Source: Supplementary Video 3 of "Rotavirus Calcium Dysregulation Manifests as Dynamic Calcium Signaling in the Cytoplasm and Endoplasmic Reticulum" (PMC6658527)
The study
The authors make cell lines and human intestinal enteroids that stably express genetically encoded calcium sensors, infect them with rotavirus, and film calcium in individual cells during infection.

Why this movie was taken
Most of the paper's recordings take about one image per minute; this one samples much faster over a short window. MA104 cells (African green monkey kidney) expressing the cytosolic calcium sensor GCaMP5G (green, brighter when calcium rises) were infected with rotavirus strain SA114F at MOI 10 and filmed from about 7 h post-infection, one image per 1.5 s, for about 10 min. Widefield epifluorescence, single panel. After filming, the cells were fixed and stained for rotavirus antigen (red) and nuclei (DAPI, blue); these still images were superimposed on the whole movie, so only green carries time information. The printed clock counts from the start of acquisition (0.0 to 10.0 min), not from infection. Scale bar 50 µm.

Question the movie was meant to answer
How does cytosolic calcium behave over seconds to minutes in individual cells of an infected culture, and how does this compare from cell to cell?

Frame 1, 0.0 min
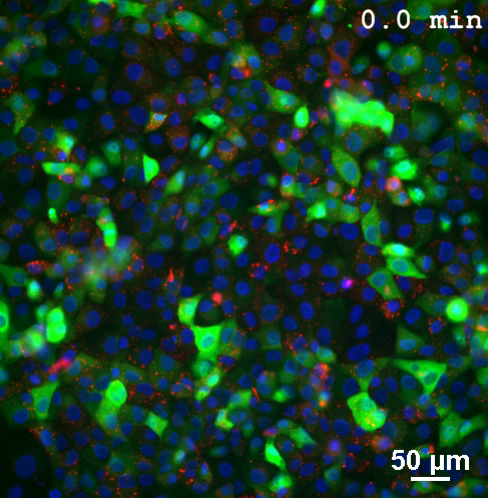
The system is a near-confluent sheet of MA104 kidney epithelial cells about 7 h into rotavirus infection. A resting cell keeps cytosolic calcium near 100 nM: SERCA pumps load the ER, plasma-membrane pumps expel calcium, and store-operated channels admit it when the ER empties. From other work, rotavirus NSP4 forms a calcium-conducting channel in the ER membrane (PMC5335360), draining the store and provoking entry from outside; the virus needs calcium to assemble its outer capsid. Sampling every 1.5 s tests whether cytosolic calcium then stays raised or comes in separate pulses, and whether neighbours act together.

At the start, the cells differ widely in GCaMP5G signal: scattered single cells and small clusters are intense, while most neighbours are dim. Some of the brightest are rounded, perhaps stressed or loosely attached. One frame cannot separate high calcium from high sensor expression; only changes within a cell will. Rotavirus antigen forms puncta around many nuclei, probably including viroplasms, plus denser clumps that may be dying cells or debris. Antigen follows GCaMP5G brightness only loosely: many speckled cells are dim, and some bright cells show little antigen. Because staining followed filming, it marks where antigen ended up, not its level now.

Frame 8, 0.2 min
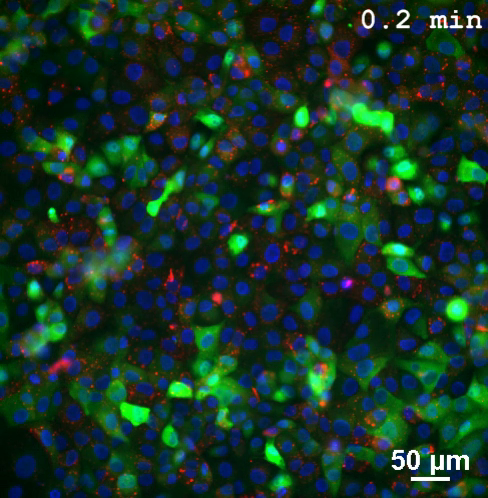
The infected cells are firing separate calcium pulses rather than holding one raised level: within about 12 s, many bright cells return to near background while formerly dim ones light up. In the lower-left sheet, one cell goes from dim to among the brightest within about 3 s and stays high, while its rounded neighbour fades. A bright pair in the lower right loses most of its signal within about 6 s. Such swings are too fast for changes in sensor expression, so much of the initial contrast was calcium caught mid-pulse.

Fast rises fit channels opening, whether ER release, entry from outside or both; declines fit SERCA and plasma-membrane pumps clearing calcium. NSP4 leak probably primes these events, but the movie cannot identify the source.

Cells fire out of step. Some neighbours brighten together or in turn, so local signalling is possible, though chance could explain it. A few compact or rounded cells stay bright, leaving sustained calcium or high expression unresolved there.

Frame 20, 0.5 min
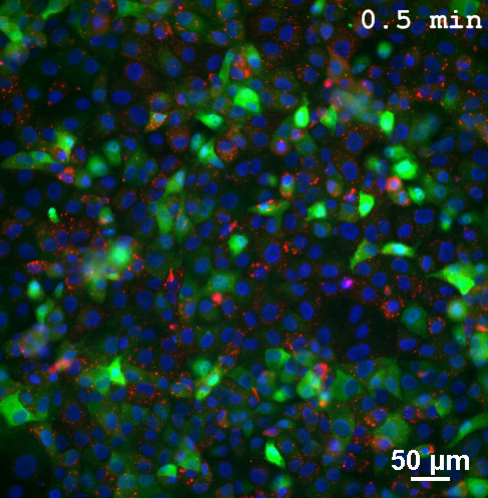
Pulses now pass between adjacent cells in ordered sequence, strengthening the case for local signalling over chance. Near the centre of the sheet, one cell rises over about 3 s. Its neighbours on either side peak about 3 s later, and two more cells beyond them brighten weakly over the next 3 to 6 s, by which time the first cell is already dim. In the lower cluster, bright signal also shifts from cell to cell along the sheet. This lag fits a diffusing messenger, probably extracellular nucleotide acting on purinergic receptors (later rotavirus work implicates ADP and P2Y1), though gap junctions are not excluded.

Recovery takes roughly 5 to 10 s in many cells, consistent with pumps clearing calcium. A cell in the raised clump peaks twice about 12 s apart, so its store or entry pathway recovers quickly.

The lower-left cell I said stayed high has since dimmed. One very bright round cell has also fallen sharply, so its brightness was largely calcium, whereas a few compact cells remain bright.

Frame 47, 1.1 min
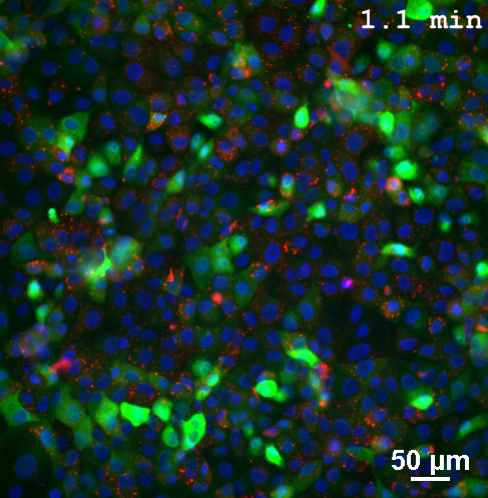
Pulses now recruit whole patches of the sheet. In the lower-left sheet, one group of cells fires and subsides over about 20 s. Two cells beside that group then rise modestly, and within about 6 s they and their neighbours on both sides are intense together. The patch therefore becomes excitable again within half a minute, although many of the cells firing now differ from those that fired first. Near the centre, activity spreads from a small cluster to the cell below and then to the cell on its left, while the lower one fades. Both sequences fit a released messenger acting locally, but its source and identity remain unseen.

Timing differs between cells. An antigen-rich round cell stays raised for roughly 25 s, two to three times longer than a typical sheet cell, perhaps because influx is greater or clearance slower. Signal in the raised clump also persists as different cells take over, though overlapping, out-of-focus cells blur its timing. Several compact cells have hardly changed, but some are clipped at the display's ceiling, so sustained calcium, high sensor expression and pulses hidden by clipping are all still possible.

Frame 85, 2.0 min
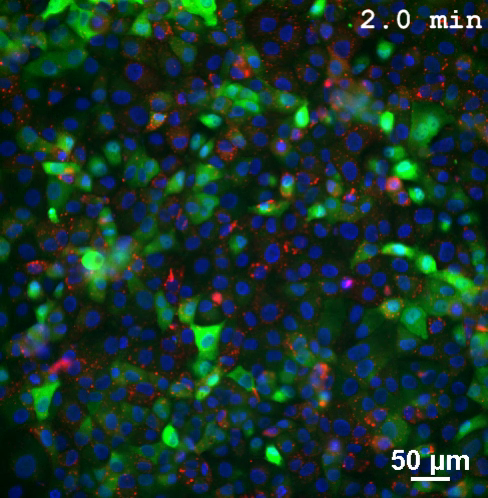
Calcium activity moves through the monolayer as shifting patches: the lower-left group falls quiet while new groups fire elsewhere. Its brightest cells fade within about 10 to 20 s as activity passes to cells at its margins, then to a few along its lower edge. By 2.0 min most of that patch is near baseline. Near the upper centre, one cell brightens and a cluster around it is raised about 10 s later. On the right, firing extends from an elongated cell along a chain of neighbours. Both fit a locally released messenger.

One cell beside a small, compact antigen-rich body near the centre fires, returns to baseline, then fires again about 40 s later. A cell below is bright as the second pulse fades. Such repeats imply that pumps restore calcium and the trigger returns, possibly through renewed NSP4-driven store release.

In the raised clump, one round cell stays bright for about 30 s while its neighbour fades and refires, so pulse duration varies between cells. Several compact cells remain steady, which favours high sensor expression or sustained calcium without distinguishing them.

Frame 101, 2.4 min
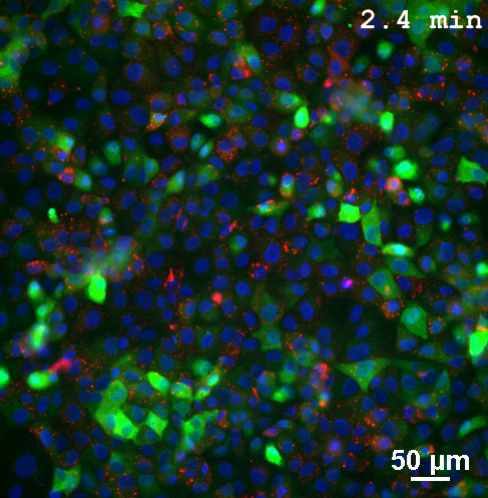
The lower-left patch becomes excitable again and fires from an identifiable starting cell. After the quiet at 2.0 min, one cell there becomes intense, a neighbour below follows about 6 s later, and within another 4 s or so cells up to roughly 110 µm away are bright while the first is dimming. If that cell is the only source, the spread averages about 10 to 15 µm/s, close to the roughly 15 µm/s reported for nucleotide-driven waves in other epithelial cells (PMC12153901). That order fits a spreading messenger better than independent firing. Gap-junction waves can be as fast, so speed alone does not identify the route.

On the right, a cluster flares and largely subsides within about 10 s. A new bright cell above it is then followed by its elongated neighbour. One cell farther along the sheet refires about 15 s after its first pulse, so clearance and recovery can be quick. An antigen-speckled cell is raised for only about 5 s, whereas a cell at the raised clump stays high for roughly 20 s, so antigen alone does not predict pulse length. Several compact cells remain steady.

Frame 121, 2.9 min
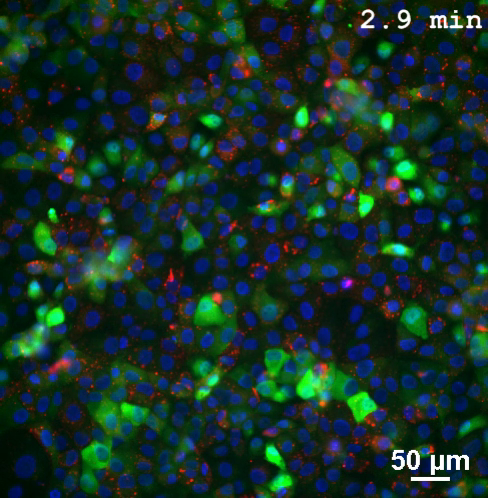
Calcium signalling keeps circulating through the sheet, and recently active cells can fire again almost at once. The lower-left patch peaks soon after 2.4 min and dims over about 10 s, then several of the same cells re-brighten roughly 20 s after the first peak before fading again. So recovery can be faster than the half minute seen earlier; store refilling or continued entry from outside could each explain it.

Not every cell recovers. Beside the large cell-free gap on the right, a cell that rose near 2.0 min after earlier pulses has held an almost level signal for about 50 s. At the bottom of the sheet another climbs from 2.6 min and is still high at 2.9. In these cells influx probably balances or exceeds clearance.

In the lower centre, one cell fires first, its left-hand neighbours follow over about 5 to 10 s, and the starter then dims. By 2.9 min activity reaches cells around the antigen-dense clump and beyond, consistent with relay by a released messenger.

Next to the compact antigen-rich body, the cell on its right fires first and halves within about 5 s; the dome-shaped cell beneath follows about 3 s later and is still high at 2.9 min, suggesting they differ in influx or clearance. A rounded cell left of the patch also falls sharply, so its brightness was largely calcium.

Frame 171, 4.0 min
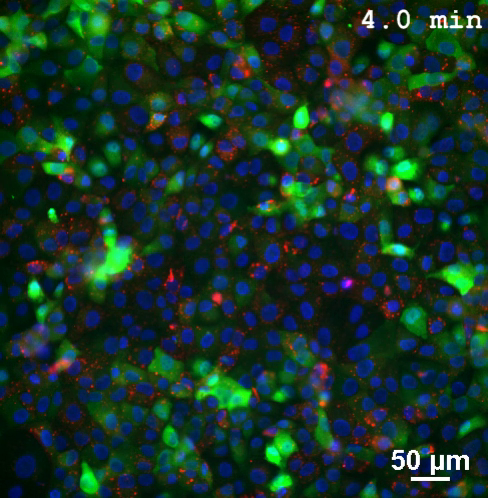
Calcium activity shifts to parts of the sheet that had been quiet for a minute or more, while the lower-left patch repeats its cycle. That patch is dim at 3.0 min, its first cells are intense by 3.1, it peaks near 3.4 and most of it has subsided by 3.7. This is another round about 40 s after the last, so stores or entry pathways keep recovering. The cell at its upper edge is raised for at least 20 s.

The far upper-left corner of the sheet, dim at 3.5 min, has a bright cluster by 3.7 and a broader patch by 4.0, consistent with local recruitment by a released messenger. In the right-centre, one bright cell is joined by its left neighbour, which stays high as the first fades.

Prolonged signal returns in the left raised clump from 3.6 to 4.0 min, though successive overlapping cells could contribute. The dome-shaped cell under the antigen-rich body, high at 2.9 min, dims within about 12 s, so its response was a longer pulse. The cells beside the right-hand gap and at the bottom of the sheet instead stay raised throughout, so pulses and sustained elevation coexist in one culture.

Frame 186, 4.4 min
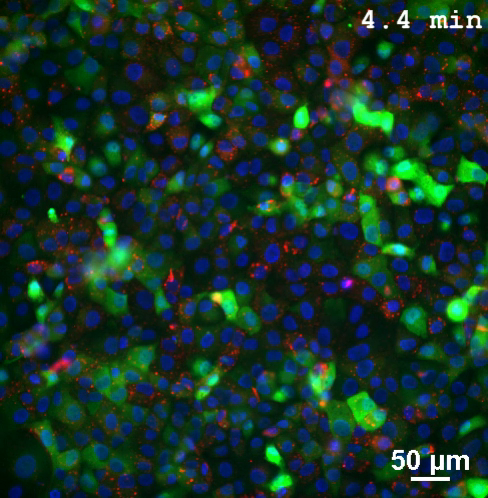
Calcium waves now have several separate starting points across the infected sheet. In the lower right, one cell fires about 7 s before the end; its right-hand neighbour and a cell beside the antigen-dense clump join within the next few seconds. On the right, cells beside a persistently bright one rise in turn, and a cell farther along fires about 15 s after the first. One of these recruits climbs in two steps from 4.1 min and is still level at its peak at 4.4, whereas most sheet cells would have begun to clear. Both sequences fit a released messenger recruiting neighbours.

The lower-left patch begins another round, led by the same cell that started the 2.2 min round, and then shows a weak, broad rise around it. The upper-left group clears within about 8 s.

The cell to the right of the compact antigen-rich body refires roughly 35 s after its last pulse. The body gains signal one sample earlier, so an infected cell there may be the trigger, though overlapping light could mimic this.

In the raised clump, the signal widens as another cell joins, then falls, and cells at its margin rise. This favours successive pulses contributing to its prolonged brightness. A rounded cell on the far right rises from dim to intense in about 3 s, so rounding alone does not mean sustained calcium.

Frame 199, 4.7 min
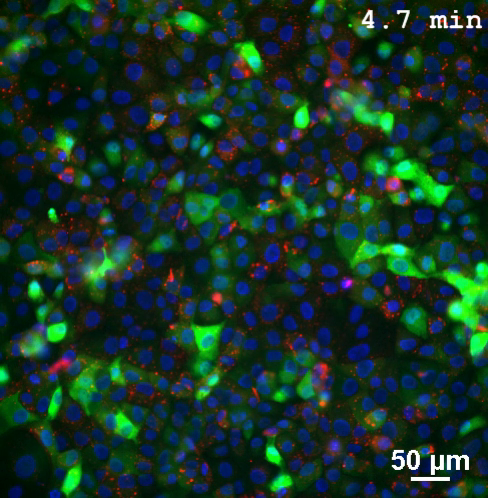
Calcium waves spread outward from local foci, with early responders recovering as later cells fire. Around the compact antigen-rich body, its already bright right-hand neighbour is followed within about 5 s by two intense cells on the other side. Weaker rises appear in surrounding cells, then farther down and left; the core clears over roughly the next 8 s, and a cell below becomes intense as the others fade. The fading amplitude outward fits a messenger diluting as it diffuses, but that late, strong response suggests differing receptor sensitivity, store filling or sensor level, or a second source. The body's signal rises and falls with its right-hand neighbour, so it could be live-cell calcium or overlapping light, and its role as trigger remains unproven.

On the right, activity moves along a chain toward a bright group about 140 µm away in roughly 17 s, or about 8 µm/s, although a round cell there was already bright, so two sources may be merging. Above this chain, the cell recruited near 4.2 min has now held a level signal for about half a minute. Cells beside the antigen-dense clump fire in turn and mostly subside. In the lower-left patch, the weak broad rise gives way to scattered single-cell pulses.

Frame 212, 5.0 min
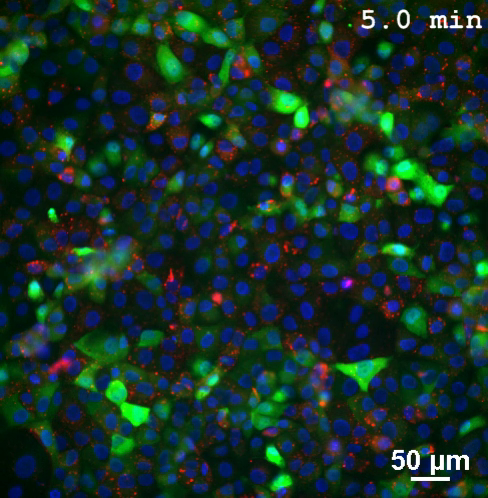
Calcium waves recruit new parts of the infected sheet as earlier responders clear. Near the top, an elongated cell beside an antigen-rich clump is already bright. Cells on both sides of it rise within about 3 s, and one roughly 100 µm to its left within about 6 s. The first cell then dims, while cells farther left brighten over the next 10 s. This order again fits a messenger spreading from a local source, although the far-left group may have its own, since some cells there were already faintly raised.

The right-hand group empties within about 8 s, including its round cell, and the late strong responder below the antigen-rich body fades over about 12 s. Both were therefore transients, and pumps remain effective.

In the lower-left patch, a cell fades as the one below it fires, then two cells above flare in turn and a broad neighbour rises only weakly. To the right of the antigen-dense clump, a weak pulse precedes an intense one in the cell above. Response amplitude thus varies between cells, probably through receptor number, store filling or sensor level.

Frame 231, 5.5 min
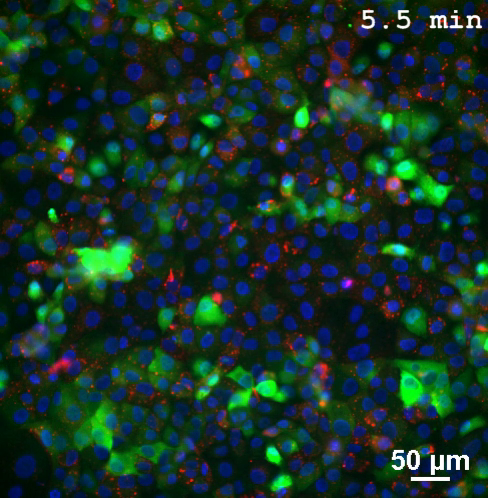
Calcium keeps passing from recovering cells to fresh neighbours, and the raised clump, weakly lit until 5.2 min, switches on abruptly. Two of its cells jump to intense together within one or two samples, and the bright region then widens over the next 10 s. Their simultaneous onset suggests a shared trigger or direct coupling. Later-joining cells probably add to the clump's prolonged brightness, though they overlap.

In the lower centre, one round cell fires, its left neighbour follows about 3 s later, and a cell below peaks as that neighbour starts to dim. In the lower-left patch, the paired cells hand over to scattered cells and a weak broad rise. A cell on its lower edge then fires, followed by its right neighbour and cells above as it fades, so the patch's starting point changes between rounds. Both orders fit a locally released messenger.

Around a compact antigen-rich body, single cells fire in turn with uneven strength; the last, at 5.4 min, is the dome-shaped cell beneath it. In the lower right, a triangular cell clears within about 10 s, and a group beside it fires some 10 s later. That delay is long for simple diffusion, so the group may have its own trigger. The right-hand cell recruited near 4.2 min is still raised after more than a minute.

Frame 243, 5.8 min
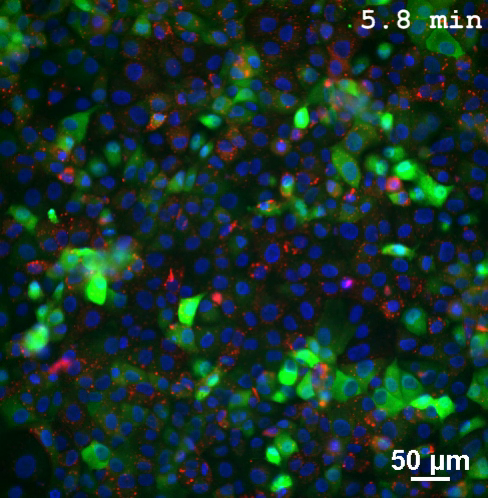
Calcium activity changes hands across the sheet again, with pulses of very different strength in adjoining cells. Beside a compact antigen-rich body, one cell clears over about 6 to 9 s. A neighbour to its lower left rises weakly, and the cell on its left then goes from faint to intense within about 3 s. The body shows no clear GCaMP5G rise, so nothing here marks it as the trigger. The order fits a released messenger, with unequal receptor number, store filling or sensor level setting response size.

In the lower centre, one group fades as a cell beside the antigen-dense clump fires; about 9 s later, cells on both sides of the clump are bright. The lower-right group hands over to its neighbours, and the lower-left patch quiets.

The raised clump loses most of its signal while a cell on its lower edge becomes intense, supporting successive pulses over one sustained elevation. A second, previously dim clump below it switches on. At the upper right, one cell fires and an adjoining cell follows within about 3 s.

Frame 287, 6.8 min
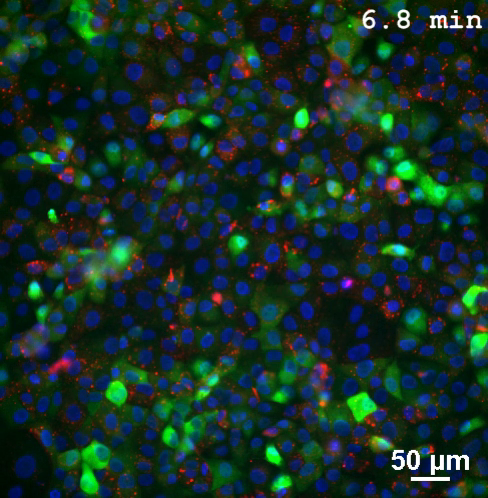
Local calcium waves burn out and restart, with the lower-left patch nearly quiet from 5.7 to 6.2 min and the rest of the lower sheet at a low ebb near 6.2. At the compact antigen-rich body, the bright cell to its lower left is joined by 5.9 min by neighbours across and above, then by the cell below, while the dome-shaped cell between them stays dark. It fired strongly at 5.4 min, so it carries sensor and can respond. It is probably refractory, through desensitised receptors, inhibited release channels or an unfilled store. It rises weakly at 6.1 min as the ring fades, which fits partial recovery. The wave evidently passed around it without needing its calcium.

Beside the antigen-dense clump, one cell fires at 6.3 min, its lower-left neighbour follows as it dims, and a weak rise appears above the clump and shifts outward by 6.8. It travels only a few µm/s, slower than the earlier wave, perhaps from weaker release or cells still refilling stores. A square cell to the right fires about 7 s after a fainter neighbour.

A cell beside the upper clump refires after about 40 s, and the lower-left patch restarts near 6.7 from the same cell that led at 2.2 and 4.2 min. Toward the upper left, one cell rises at 5.9 min and then holds level for about 50 s, another sustained response.

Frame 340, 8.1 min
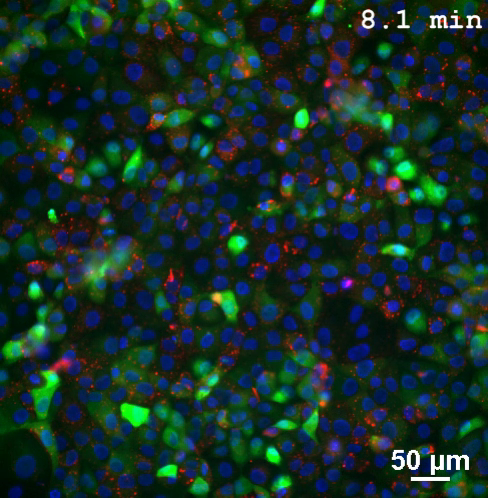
Calcium activity sweeps through the lower patch and then restarts from fewer cells, showing that a cell's place in each round is not fixed. At 7.0 min much of the patch is raised. By 7.2 it is dimming while a cell farther right is intense, and by 7.4 the brightest cells sit beside the antigen-dense clump. This fits relay by a released messenger. The patch's left side flares again at 7.6, and by 8.1 most of it is quiet apart from one intense cell. That cell peaked among many others near 7.1, several seconds after the leader of that round, whereas now it fires ahead of the patch.

Near the centre, the cell to the right of the small antigen-rich body fires at 7.0, again more weakly at 7.2, and at 8.0 to 8.1. GCaMP5G signal at the body rises and falls in step each time, so it could be part of that cell or a live infected cell against it, though overlapping light remains possible.

The left raised clump lights at its upper edge, then across its middle, and fades by 7.9; the upper-right clump peaks slightly later with shifting bright cells. Both again suggest successive pulses. At 8.1 activity emerges around the second left clump, while several compact cells remain steady.

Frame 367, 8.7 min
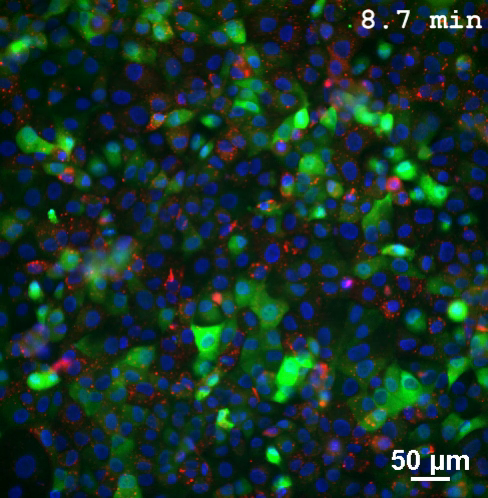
Two overlapping waves now pass around the small antigen-rich body. The cell on its right loses most of its 8.1 min pulse within about 8 s. A broad cell farther right rises at 8.2, and a dome-shaped cell beneath the body becomes intense at 8.4. By 8.5 the dome's left neighbour and several cells to its right are strongly raised as the dome dims; most then fall by 8.6, and a cell below fires from 8.6 to 8.7. Because the broad cell rose before the dome, a single source does not easily explain this order, although a released messenger could still recruit the others.

The broad cell does not clear. It pulsed and recovered earlier, but now holds nearly level to the end of this interval, and a second cell higher in the right-centre has done the same since 8.2. In these cells influx probably now keeps pace with the pumps.

The body gains little GCaMP5G signal when the dome fires, then peaks with its right-hand neighbour at 8.5. That argues against simple glare from the dome and suggests the body belongs to, or lies against, the right-hand cell.

In the lower right, firing shifts from one cell to its upper neighbour, then to cells below and finally to a broader group. A far-right round cell switches on at 8.3 and stays high for about 24 s.

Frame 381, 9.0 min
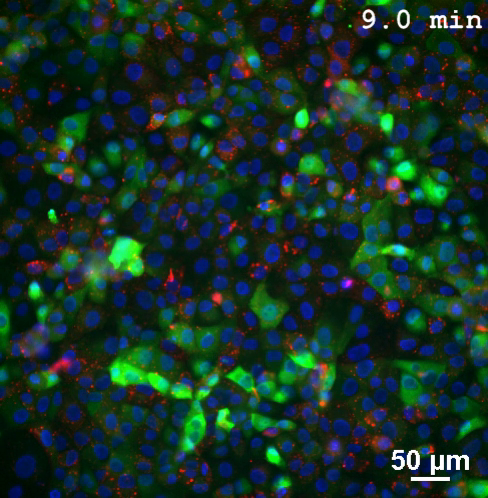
Infected cells relay calcium along clear chains while earlier responders recover. In the lower-left patch, a broad weak rise at 8.8 min precedes one intense cell at 8.9, then its right neighbour and a third cell by 9.0. This order fits a released messenger that weakly stimulates many cells, with full discharge only in the most responsive. On the right, activity passes down a chain over roughly 80 µm in 8 s, near the earlier wave speed.

Beside the antigen-dense clump, two touching cells alternate: one fades as its upper neighbour brightens, refires about 15 s after its first pulse, then fades as the neighbour brightens again. Clearance and re-excitation there are exceptionally quick, although what enforces the alternation is unclear.

In the left raised clump, a blurred round cell flashes and fades before a sharper-edged cell becomes intense. Here successive cells at different depths clearly contribute. The far-right round cell falls to baseline within about 20 s, so its response, roughly 35 s in all, was still transient. The broad cell right of the antigen-rich body contrasts with it: it has stayed level since 8.3 min while waves passed around it.

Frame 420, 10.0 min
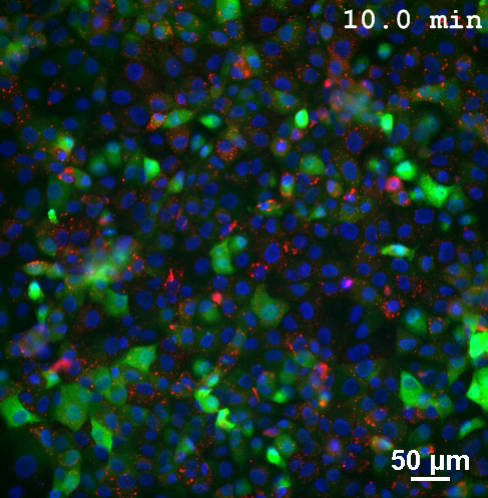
At the end of the film, infected cells are still firing, clearing and recruiting neighbours. The lower-left chain clears by 9.2 min; a weak broad rise follows, then an intense adjoining pair at 9.5, and activity reaches the patch's outer margin by 9.6 to 10.0. Near the centre, a cell flares at 9.3, cells below rise only weakly to moderately by 9.6, yet the dome beneath the antigen-rich body fires strongly at 9.5. A diluting messenger alone would not predict that late, strong response, so the dome may be more sensitive or have its own trigger.

Pulse length varies: the cell left of that body fires and clears within about 10 s, another beside a compact cell stays high for roughly 30 s, and a broad patch cell has not returned to baseline since about 8.8.

Over ten minutes, most active cells produced separate, repeated pulses, often in local sequence. A minority switched to a sustained elevation instead, lasting from over one to about eight minutes, several still raised now. Their steep onset after earlier pulses rules out steady high sensor expression. Steady compact cells remain unexplained, and the calcium source, messenger and NSP4's role were not tested here.

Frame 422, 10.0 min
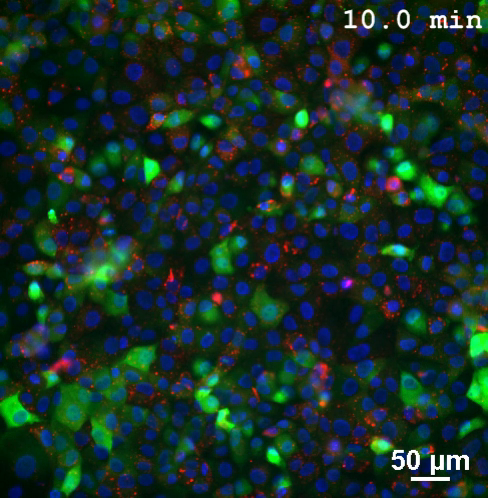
In these last few seconds, infected cells are still at opposite phases of their calcium cycles, some clearing a pulse while others start one. In the lower right, the triangular cell and the group below it dim steadily over about 3 s, consistent with SERCA and plasma-membrane pumps removing calcium. Over the same 3 s, an antigen-speckled cell some 70 µm away brightens; this could be relay by a released messenger or its own trigger, and two samples cannot separate them.

In the lower-left patch, a cell fades while one at the lower margin and another on the far left brighten, continuing the hand-over. A cell above the left raised clump and one beside the elongated bright cell on the right also rise modestly, while the broad patch cell stays raised.

The film therefore stops mid-activity. The last half minute is among the quieter stretches, but similar lulls earlier, near 6.2 and 7.2 min, were followed by recovery, so it need not mean that signalling is running down. How these fast pulses sum over the whole infection lies beyond a ten-minute window.

